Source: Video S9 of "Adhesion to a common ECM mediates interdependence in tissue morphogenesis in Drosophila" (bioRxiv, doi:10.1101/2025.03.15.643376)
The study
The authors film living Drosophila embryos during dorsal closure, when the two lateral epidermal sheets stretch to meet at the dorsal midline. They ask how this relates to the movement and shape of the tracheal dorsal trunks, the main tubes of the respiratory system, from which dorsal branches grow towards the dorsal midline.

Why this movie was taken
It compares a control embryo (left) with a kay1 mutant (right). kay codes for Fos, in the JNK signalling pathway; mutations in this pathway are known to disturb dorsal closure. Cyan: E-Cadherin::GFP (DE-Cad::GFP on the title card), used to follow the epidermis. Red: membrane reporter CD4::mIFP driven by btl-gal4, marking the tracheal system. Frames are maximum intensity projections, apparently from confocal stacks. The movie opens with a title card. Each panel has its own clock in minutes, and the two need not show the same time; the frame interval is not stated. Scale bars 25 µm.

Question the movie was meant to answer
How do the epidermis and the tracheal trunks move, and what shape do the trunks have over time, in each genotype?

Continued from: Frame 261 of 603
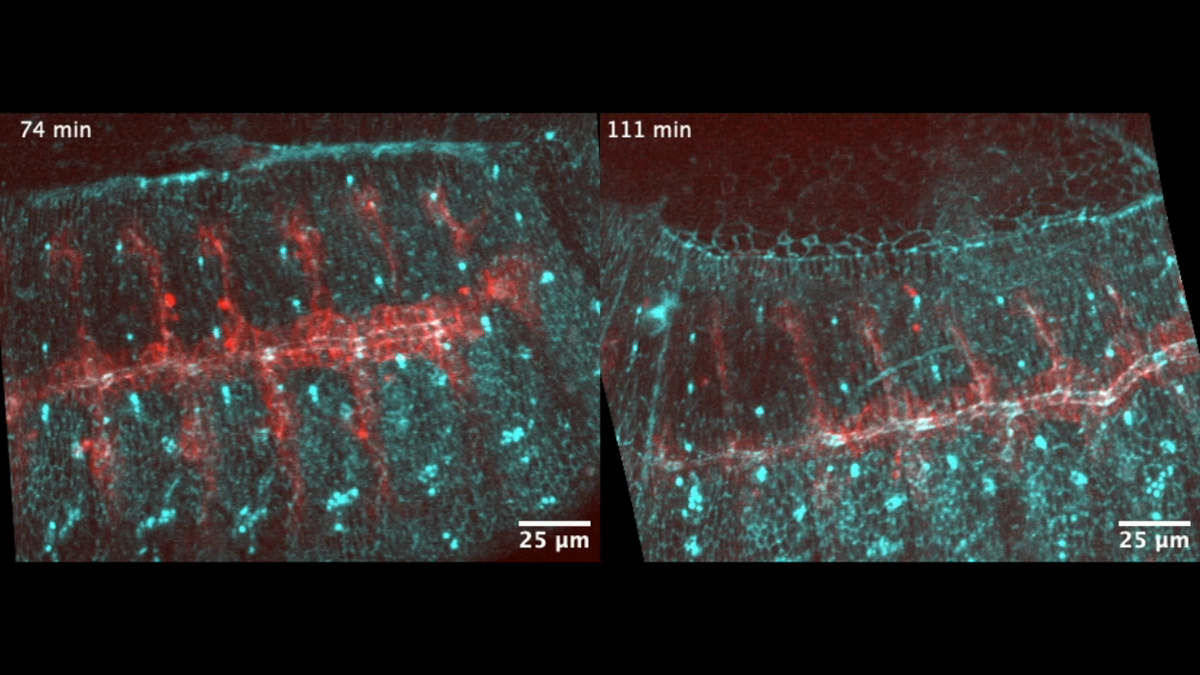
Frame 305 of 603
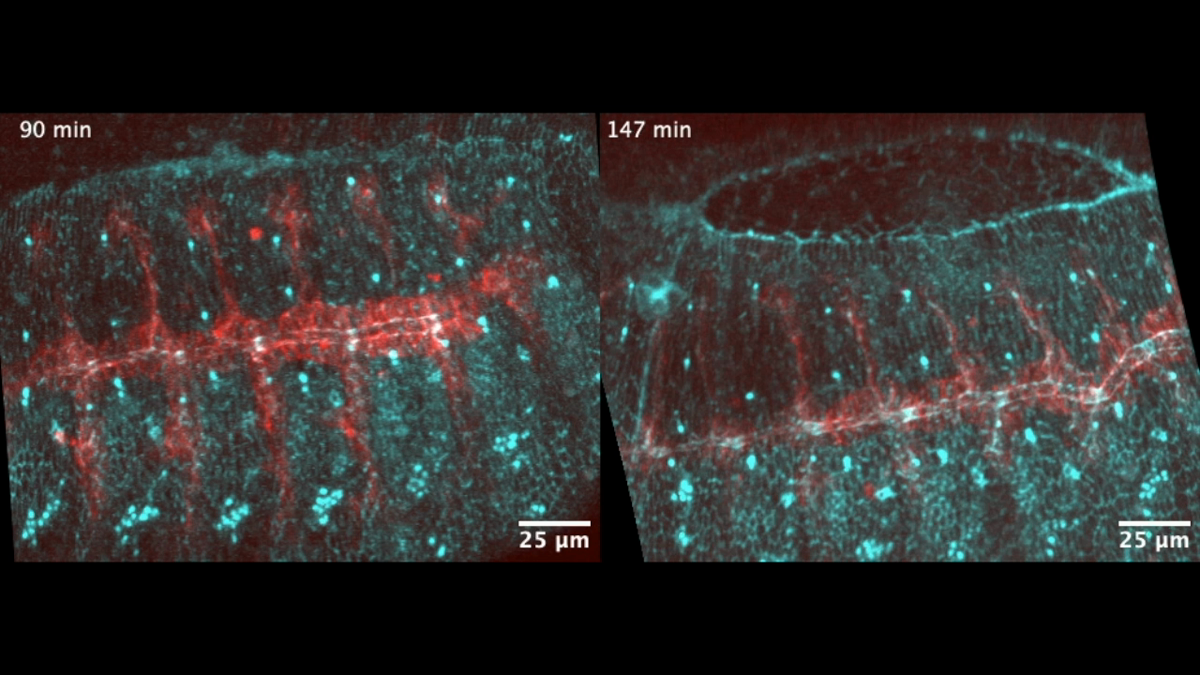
The control embryo finishes closing along the visible stretch: its facing epidermal edges merge by about 82–86 min, and the E-Cadherin-rich seam then softens as new junctions replace the two fronts. The last-closing part of its trunk rises about 3–6 µm, while the part beneath the earlier-sealed seam rises 2–3 µm, and the trunk ends nearly straight. Neighbouring epidermis follows the same gradient, rising 4–6 µm at the late-closing end and slipping slightly ventrally at the other, so the trunk stays with its flank, although a small tilt of the embryo may contribute. The recording then holds at 90 min, so later stillness is not biological arrest.

The kay mutant still has an eye-shaped opening at 147 min. Its front advances only about 5–6 µm in 36 min, and the more mobile corner zips roughly 15 µm, far slower than the control. The border row of amnioserosa cells fades from view, perhaps through contraction and inward movement, though detachment is possible.

Most of the mutant trunk rises about 4 µm, but the bottom of its bend rises only about 2 µm, deepening the step into a zigzag. Uneven pull, or tube elongation that incomplete closure fails to straighten, would explain this.

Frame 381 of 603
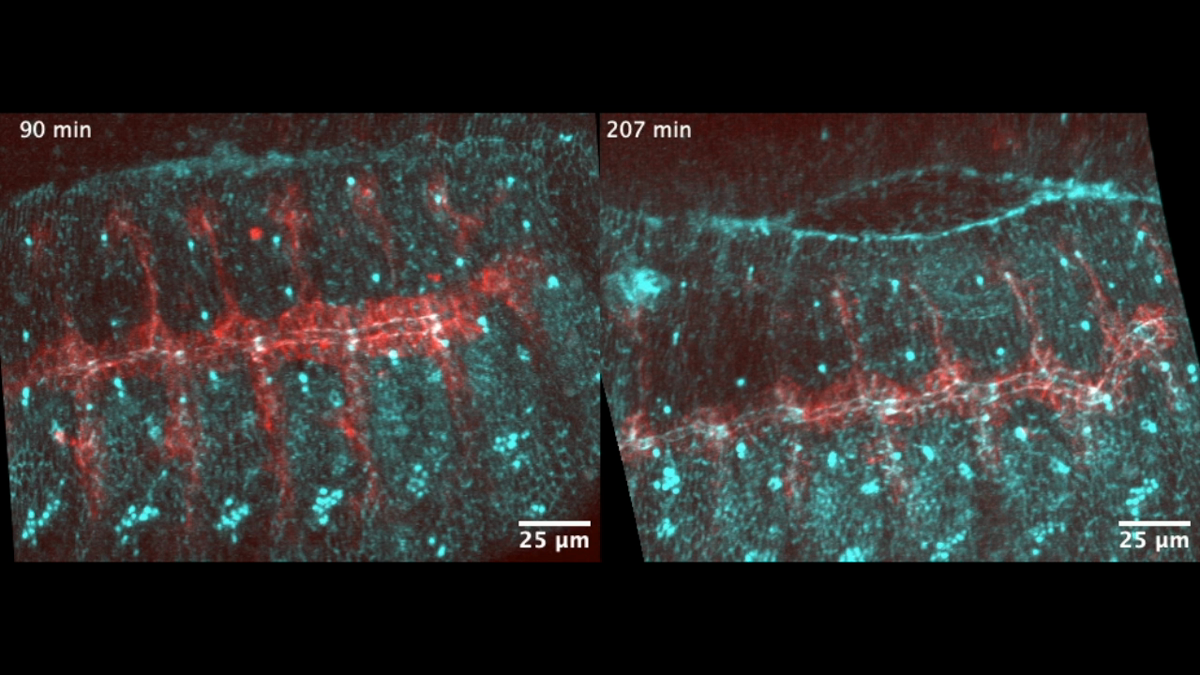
The kay mutant is still closing its dorsal gap, now mainly by zipping. Between 147 and 207 min each corner advances about 30 µm, mostly after about 165 min, and the facing edges draw from some 37 to 24 µm apart. Loss of Fos therefore delays closure without abolishing the joining of the two sheets. The near edge rises only 1–3 µm; most narrowing comes from the far edge.

The trunk's zigzag steepens and shallow undulations appear along the tube. Most of the trunk rises about 4 µm, little more than the epidermis beside it, so the general shift is shared with the flank. At the bend the tissues behave unevenly: the bottom stays put and epidermal spots ventral to it slip ventrally by 2–4 µm, while those along the rest of the trunk rise. Uneven movement of the overlying tissue may therefore help to shape the bend, alongside tube elongation without enough stretch to straighten it, or anchoring at branches. The paired E-Cadherin lines look more widely separated in places, fitting lumen growth.

Some dorsal branch stalks fade, perhaps thinning or leaving the imaged depth, so branch loss cannot be concluded. The control remains held at 90 min.

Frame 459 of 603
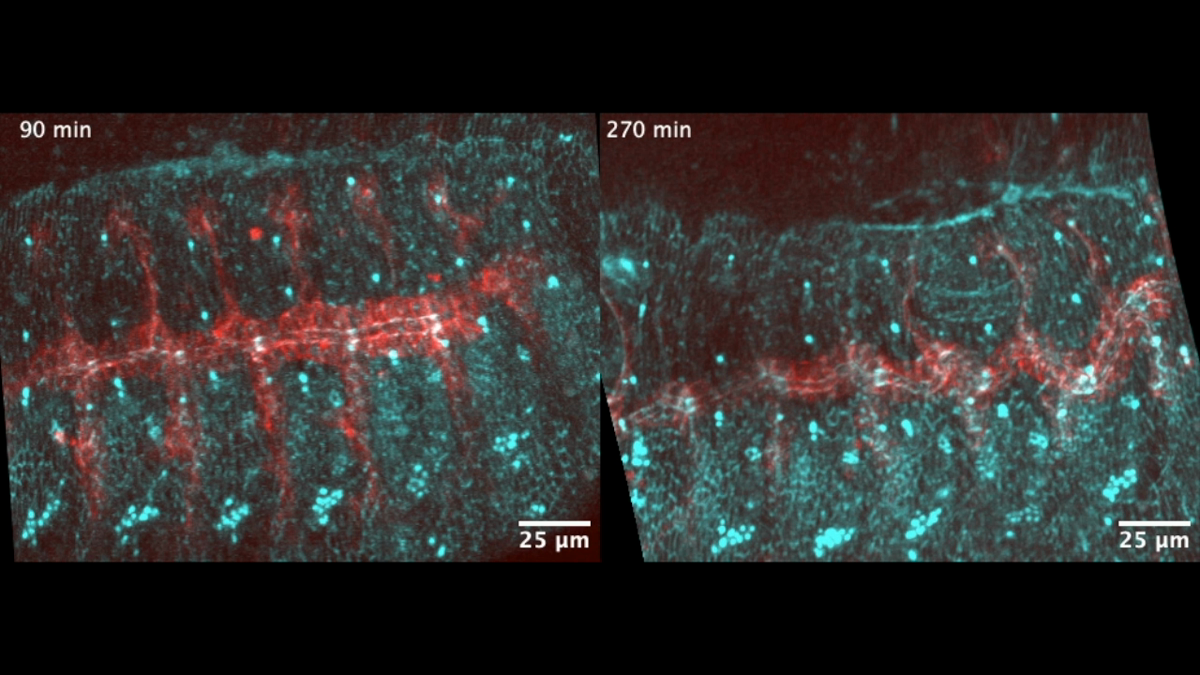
The kay mutant is close to finishing closure while its trunk turns into a wave. Over 63 min the facing epidermal edges draw from about 22 to 10 µm apart and the opening shortens to a narrow slit, mainly as one corner zips some 25 µm. Behind it the E-Cadherin-rich seam softens, as in the control, but the sealed epidermis has a ragged contour, suggesting poorly matched or puckered sheets.

The trunk's step steepens steadily: its crest rises about 12–15 µm and its trough only about 3 µm. New bends deepen nearby, with several crests near dorsal branch bases and troughs near ventral branches. Most of the surrounding flank, including tissue ventral to the trunk, rises about 8–10 µm while the seam rises only 3–6 µm, so the embryo is probably rolling and the flank is no longer held stretched. Rolling alone would not fold the tube. Its contour goes from roughly a quarter to about a third longer than the straight line between its ends, while epidermal landmarks neither spread nor close along the body axis. This favours real tube elongation, with too little stretch to straighten it, over axial squeezing. Since bending worsens as the gap seals, late closure alone does not rescue trunk shape. The control remains held at 90 min, so no age-matched comparison is possible.

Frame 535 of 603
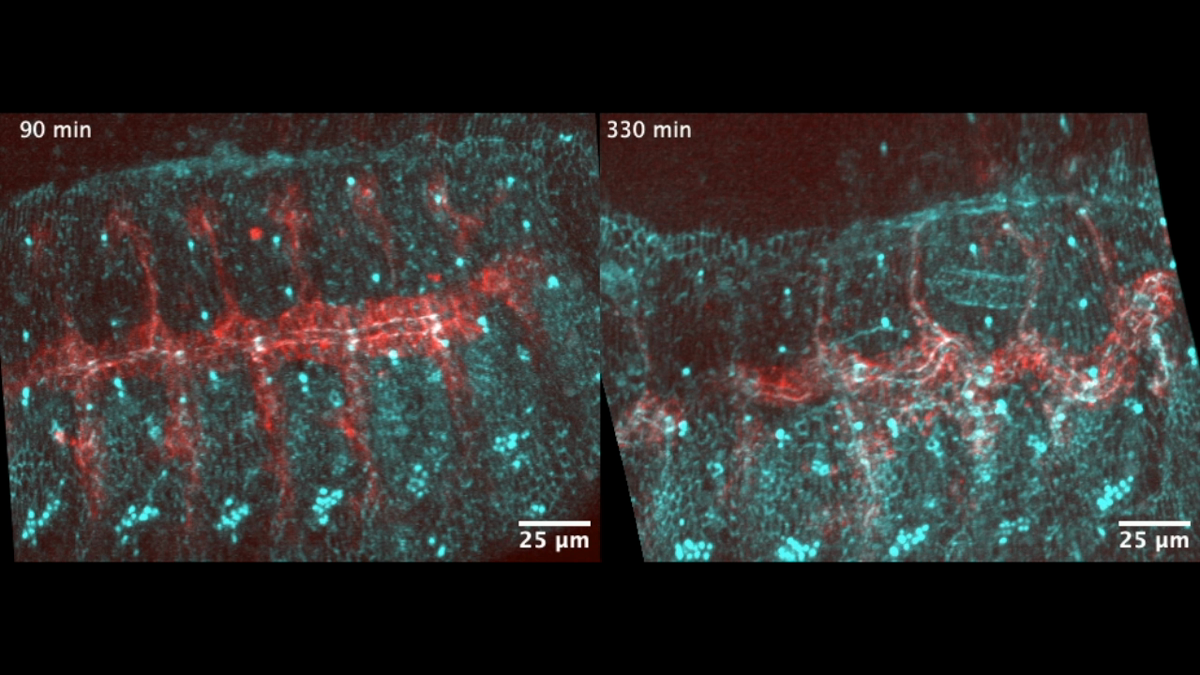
The kay mutant now appears to finish dorsal closure, yet its trunk stays wavy. The remaining slit can no longer be made out by about 291–300 min, and the E-Cadherin-rich seam becomes patchier, as expected when leading edges become ordinary junctions. The ragged contour of the sealed epidermis also evens out, so part of that puckering was temporary.

Most trunk bends persist rather than deepening much, while the steepest one folds further and the E-Cadherin lines within the tube look looped and tangled. Epidermal landmarks meanwhile spread apart by about a tenth along the body axis, which should help to pull the tube straight, yet it stays bent. The tube has thus probably kept an excess length that neither sealing nor this spreading takes up. One stretch fades beside a still-bright piece, more likely by bending out of the imaged depth than by breaking.

Dorsal branch stalks that had faded are visible again, with thin E-Cadherin lines reaching close to the seam, and fine E-Cadherin-rich, reporter-positive strands appear ventral to the trunk. This argues against branch loss and fits junction maturation in narrow tubes, although a deeper focus would also reveal them. Ventral clusters and part of the trunk shift ventrally by several micrometres, suggesting slight embryo rolling. The control remains held at 90 min.

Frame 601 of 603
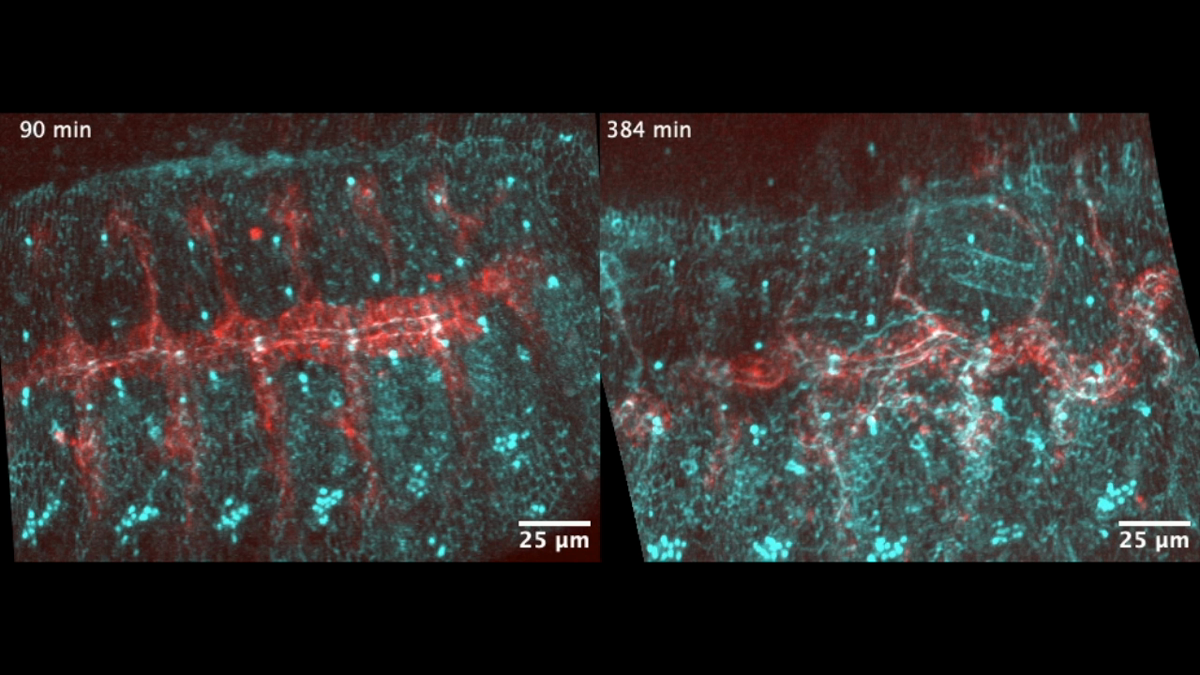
The kay mutant keeps its convoluted trunk for almost an hour after the gap has sealed, so sealing has not straightened the tube. The E-Cadherin-rich seam dims and broadens further without reopening, as expected when former leading edges become ordinary epidermis, although focus may contribute.

The whole region is lengthening along the body axis: epidermal landmarks above the trunk spread by about 10%, for example from 36 to 40 µm. Between a bright E-Cadherin ring, probably a fusion joint between tracheal segments, and the neighbouring crest, the trunk's straight span grows from about 33 to 39 µm. Roughly half of that gain is thus shared with the tissue around it, and the rest may be local tube growth or a bend opening out. Its E-Cadherin lines become longer and clearer, fitting tube maturation.

One dorsal branch kinks more sharply near its base and its neighbour bows outward, which suggests slack or uneven tension.

Overall, the mutant's trunk and epidermis move together early, but bending develops as flank advance slows. This favours lost stretch with continuing tube growth, while a tracheal role for Fos remains possible. The control, held at 90 min, cannot show whether its older trunk stays straight.

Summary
In early dorsal closure, epidermal flank cells elongate toward the midline as the amnioserosa contracts, while tracheal cells already form fused trunks with dorsal branches. Front and trunk travel about the same distances in both embryos, roughly 45 and 30–35 µm, but in about 74 min in the control and 111 min in the kay mutant. Control epidermal edges meet at one corner by 36–48 min and zip shut along the visible stretch by about 82–86 min. Its trunk gains paired E-Cadherin lines and straightens; recording then holds at 90 min.

The mutant trunk has only a shallow bend at 72–90 min, then forms a step by about 111 min and a zigzag by 147 min, as its near epidermal front slows. Zipping continues, but the trunk becomes wavy by 207–270 min. The gap can no longer be seen by about 291–300 min, yet the tube is still convoluted at 384 min. Loss of Fos thus delays closure here without preventing it. The likeliest explanation is that a growing tube, no longer stretched by an advancing flank, takes up its excess length by bending.

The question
In both genotypes, epidermis and trunk move dorsally together, the trunk covering about two-thirds to three-quarters of the front's distance, and both are slower in the kay mutant. The control trunk becomes straighter (frames 121–305); the mutant trunk bends as the near front slows and remains convoluted after sealing (frames 235–601).

The movie shows movement and shape clearly for each embryo over its own recording, but answers the genotype comparison only partly. One embryo represents each genotype, and the control ends at 90 min. A control embryo in another movie of the study (Video S8) still has a smooth trunk about 20 min after its gap closes, which supports a genotype difference but does not cover the mutant's later hours. Coupling is supported by trunk and neighbouring epidermis sharing the same local movement. It is not proven, because tissue ventral to the trunk often moves as far, so embryo rolling contributes, and because kay is affected everywhere, so Dpp signalling or Fos within trachea could act.

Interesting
First, the mutant trunk's contour grows from under 10% to roughly 30% longer than the straight line between its ends between 111 and 270 min, while epidermal landmarks keep their spacing along the body axis. Axial squeezing therefore does not explain the bends, and tube growth does. In other work, expanding apical membrane elongates tracheal tubes against an elastic luminal matrix, and an imbalance makes them curvy (PMC10597583). Confidence is moderate, because projection hides depth; three-dimensional length measurements in age-matched controls and embryos with epidermis-only JNK inhibition would test it.

Second, several mutant bends crest near dorsal branch bases and dip near ventral branches, and epidermal spots beside the deepest dip slip ventrally while others rise. Branches may anchor the tube, or attachments to the epidermis may pass uneven movement to it: Video S2 shows Talin-rich lines crossing the trunk close to branch bases. Confidence is moderate to low, since few segments are visible; laser-cutting branches or attachments separately and watching for bend relaxation would distinguish these.

Third, dorsal branch tips rise almost exactly with the epidermis above them in both genotypes, so their lengthening could be partly passive, although tip migration is known to pull. Confidence is moderate, because matched speed does not reveal force; cutting the epidermis beside a migrating tip would test it. The round btl-reporter-positive bodies between branches are probably hemocytes, but only a hemocyte marker could show this.

